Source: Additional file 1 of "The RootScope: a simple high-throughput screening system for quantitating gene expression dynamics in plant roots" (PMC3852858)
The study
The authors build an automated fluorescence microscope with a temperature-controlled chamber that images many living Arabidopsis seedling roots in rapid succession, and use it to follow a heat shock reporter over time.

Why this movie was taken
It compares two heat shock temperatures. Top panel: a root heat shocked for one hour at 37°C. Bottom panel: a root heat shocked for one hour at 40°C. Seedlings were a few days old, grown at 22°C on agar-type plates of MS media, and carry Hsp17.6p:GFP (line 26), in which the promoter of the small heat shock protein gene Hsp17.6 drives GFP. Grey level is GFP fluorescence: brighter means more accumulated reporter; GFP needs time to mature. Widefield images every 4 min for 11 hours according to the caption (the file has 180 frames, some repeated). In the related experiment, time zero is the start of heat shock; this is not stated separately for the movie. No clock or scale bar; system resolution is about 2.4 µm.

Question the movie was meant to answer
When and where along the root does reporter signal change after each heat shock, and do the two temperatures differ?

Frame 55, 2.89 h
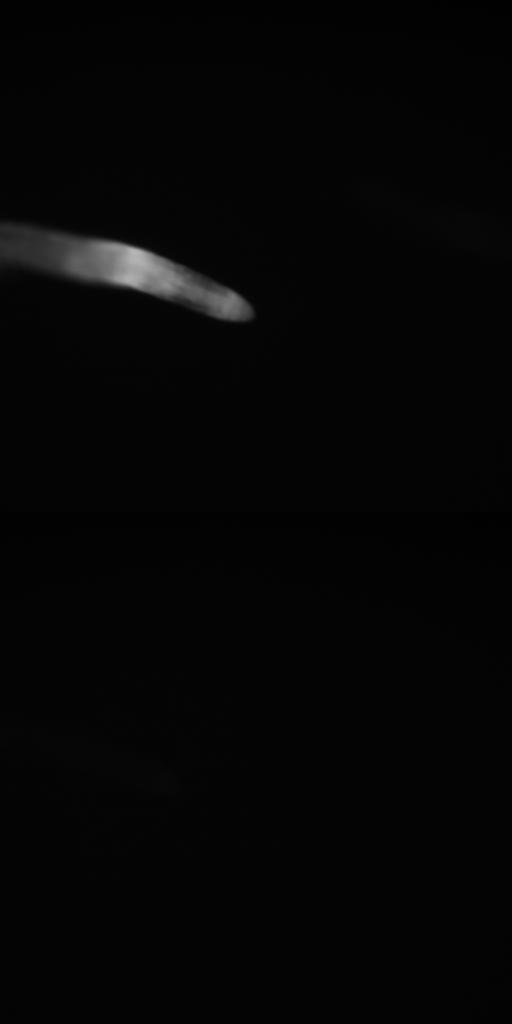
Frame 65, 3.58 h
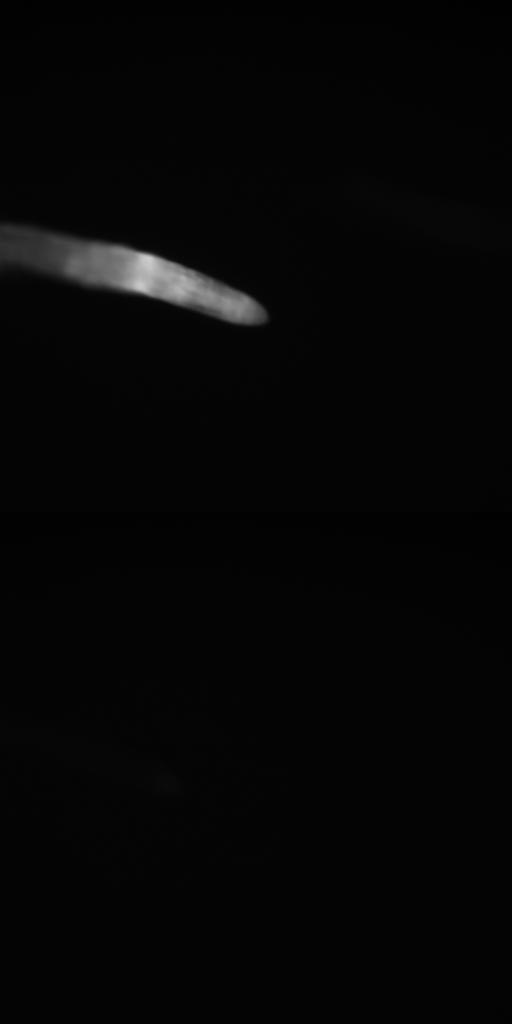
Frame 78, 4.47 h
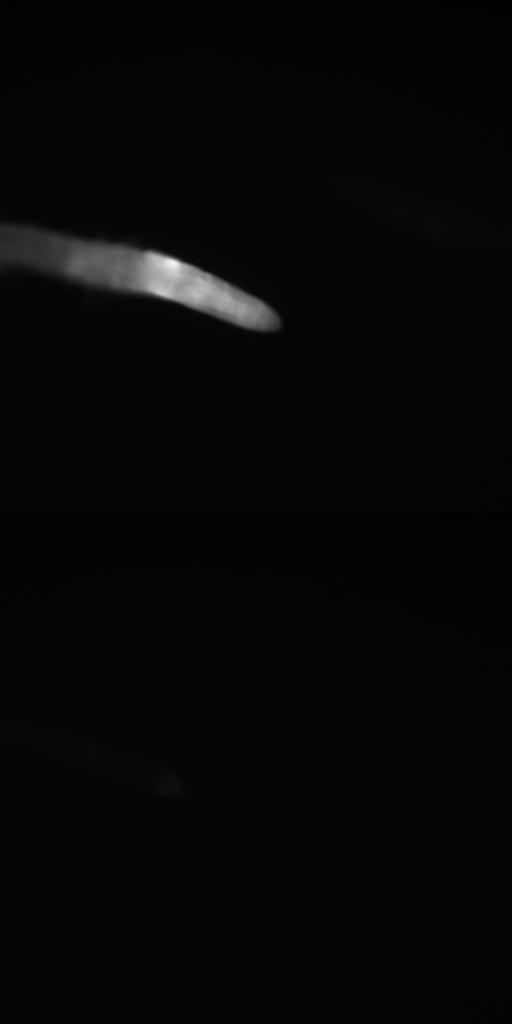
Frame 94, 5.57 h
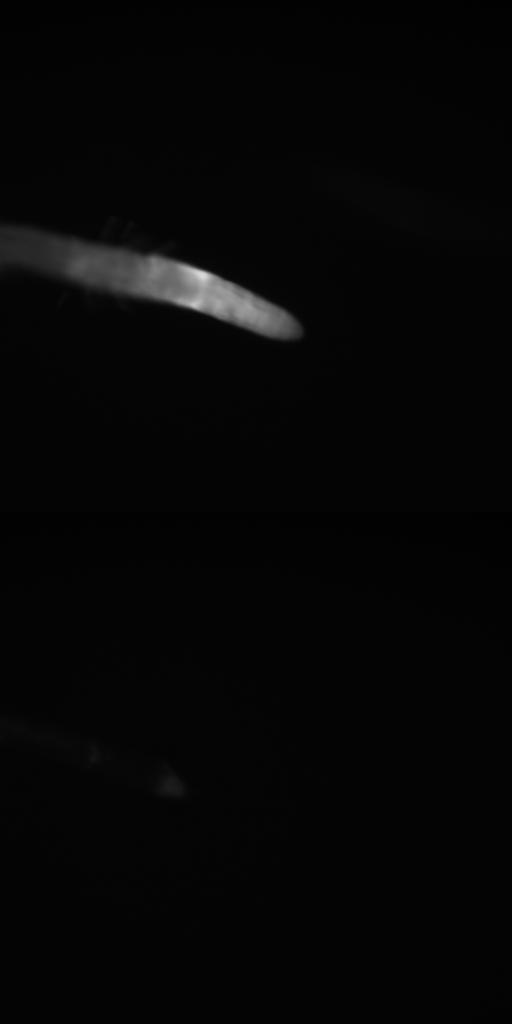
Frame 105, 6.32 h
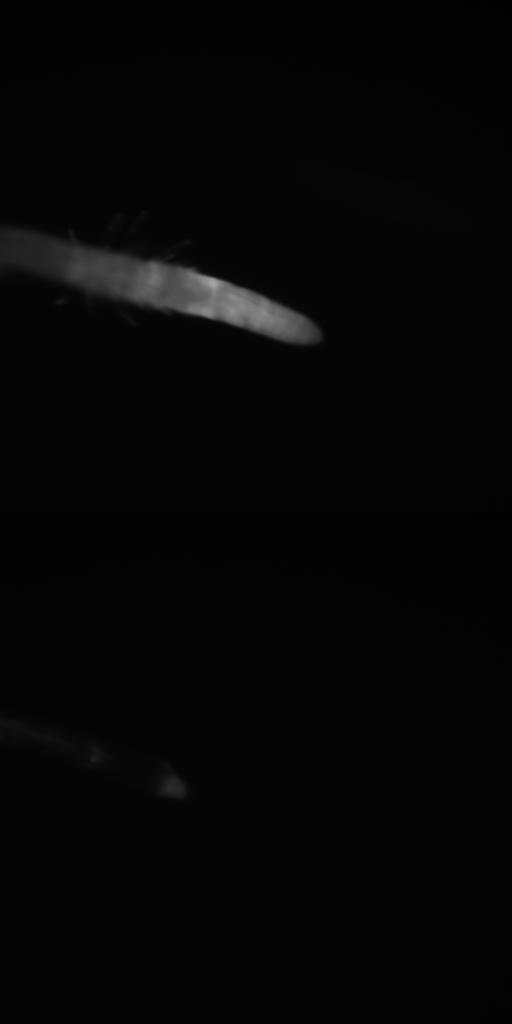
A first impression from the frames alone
The zone that responds most at 37°C stays dark at 40°C between two responding regions. Seen: the cap and older tissue brighten for hours while the stretch between remains by far the dimmest, with sharp edges on both sides; convincing apical growth is absent. At 37°C the equivalent presumed zone becomes the brightest. Inference: meristem and elongating cells may be selectively killed, held in translational arrest, or may have switched to a non-inducible state. The cap's survival next to a silent meristem is notable. The heat difference is only three degrees, suggesting a threshold specific to cell state.

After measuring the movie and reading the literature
Growing zone stays dim after 40°C shock
In one root shocked for an hour at 40°C, the tip and older tissue switched on a heat-response reporter while the zone between them, probably the growing zone, stayed much dimmer for the 11-hour recording; after 37°C a dim zone in a similar place was also seen, but it filled within hours.

What cannot be tested comes first: there is one 40°C root, no viability stain, and no replicate at 40°C. Fig. 6 of the paper probably shows the same root. Cause is therefore open.

What is seen is solid for that root. After one hour at 40°C the Hsp17.6 reporter appears at the tip, probably the cap, and later in older tissue. The stretch between, probably meristem and early elongation zone, reaches 16 grey levels at 11 h, against 92 and 67 on either side and a background of 5. Before induction that stretch is as bright as its neighbours and has a similar outline, which argues against burial or focus. Elongation behind the tip has almost stopped: spot-to-tip length is 96 px at 4.5 h and 100 px at 11 h, while the 37°C tip advances 187 px.

At 37°C the first reader is right late and wrong early. The window 45-55 px behind the tip starts as a trough (39, against 73 in the cap and 130 in the older band at 2.27 h). It matches the cap at about 3.5 h and becomes brighter than both after about 5.5 h. The other movie, a second 37°C recording and probably a second root, also has an early trough at 50 px. So a dim zone between two lit ones occurs in 2 of 2 37°C recordings and is not unique to 40°C. What differs at 40°C is that it is far deeper relative to the cap (gap/cap 0.05-0.15, against 0.35 rising above 1 at 37°C) and does not fill within 11 h.

I favour, at about 45%, living cells that respond late or weakly. The gap does rise, and faster at the end while the cap slows. But several measurements go against this. The gap signal keeps a nearly constant ratio to older tissue from 7 to 11 h, a fit using older tissue leaves only 1-4 levels unexplained, and scaled to its own highest value the gap is not clearly later than older tissue. Scatter or vascular GFP over dead or silent meristem would look the same. The order also differs: the cap leads by over two hours at 40°C, whereas the older band slightly leads at 37°C. Killing (about 35%) and a lasting non-inducible state (about 15%) remain open.

The paper states the tip-then-vasculature localisation and the delay at 40°C, and pictures the gap without naming it. Figs 3, 4 and 7 cover 37°C only. Ten searches found no closer result. What is left is modest: a measured gap, and the idea that it extends a normal early trough. Viability staining and several 40°C roots followed for a day would decide.

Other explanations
(1) Meristem/early elongating cells substantially killed while cap and older tissue survive, the faint gap signal being scatter or vascular GFP (about 35%). For: near-arrest of elongation; the fit in a check and constant ratio in a check. Against, weakly: a trough also occurs in growing 37°C roots. No viability stain, so death is neither shown nor excluded. (2) Living but lastingly non-inducible state specific to 40°C (about 15%): same evidence as rival 1 for its faint signal; against, the same zone is clearly inducible at 37°C, though that does not test 40°C. (3) Focus, burial or uneven light (about 5%): against, even pre-induction brightness and outline across the gap and sharp structure on both sides; one focal plane only, so depth is not directly tested. Scatter would fill the gap, not create it.

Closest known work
Nearest, PMC3852858 (opened in full): same movie; reports delayed, tip-then-vasculature signal at 40°C and pictures the gap. Left as new: naming and measuring the gap, the near-arrest of growth, and comparing it with the early 37°C trough. PMC9012957 (opened, passages): same lab and reporter, 37°C whole-tip kinetics in hsfa1d; no map, no 40°C. PMC8879574 (opened, passages): prolonged 30°C shrinks the root meristem through callose and reduced phloem unloading; no heat-shock reporter. PMC8513250 (opened, passages): review of stress-induced root stem-cell death and heat-induced quiescent-centre division; background for the death rival only. PMC10283073 (opened, passages): heat-shock promoter in laser-heated single root cells; advises different power for small meristematic cells; no whole-root pattern. PMC13443300 (abstract only): 31°C reduces meristem size.

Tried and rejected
Withdrawn after the recheck: a fixed order at both temperatures (cap leads at 40°C, band leads at 37°C), and a 'tenfold' lag. Gap-behind-cap lag at +8 levels is 0.41 h at 37°C and 5.8 h at 40°C, but 0.83 and 2.5 h at half of each region's highest value, so the ratio depends on the measure (about 14 or 3). Also withdrawn: that the 37°C equivalent is not the most responsive zone; it is, late. Tested: focus/burial (against), saturation (against), scatter (cannot be excluded as the main source of late gap signal), moving landmarks, tip shift mistaken for growth (19 px tip shift, 15 px shared by the upstream spot). Texture tracking in older tissue failed by the last frames (correlation 0.42); the spot tracked at 0.94 or better. Frame 174 onward excluded for an abrupt jump.

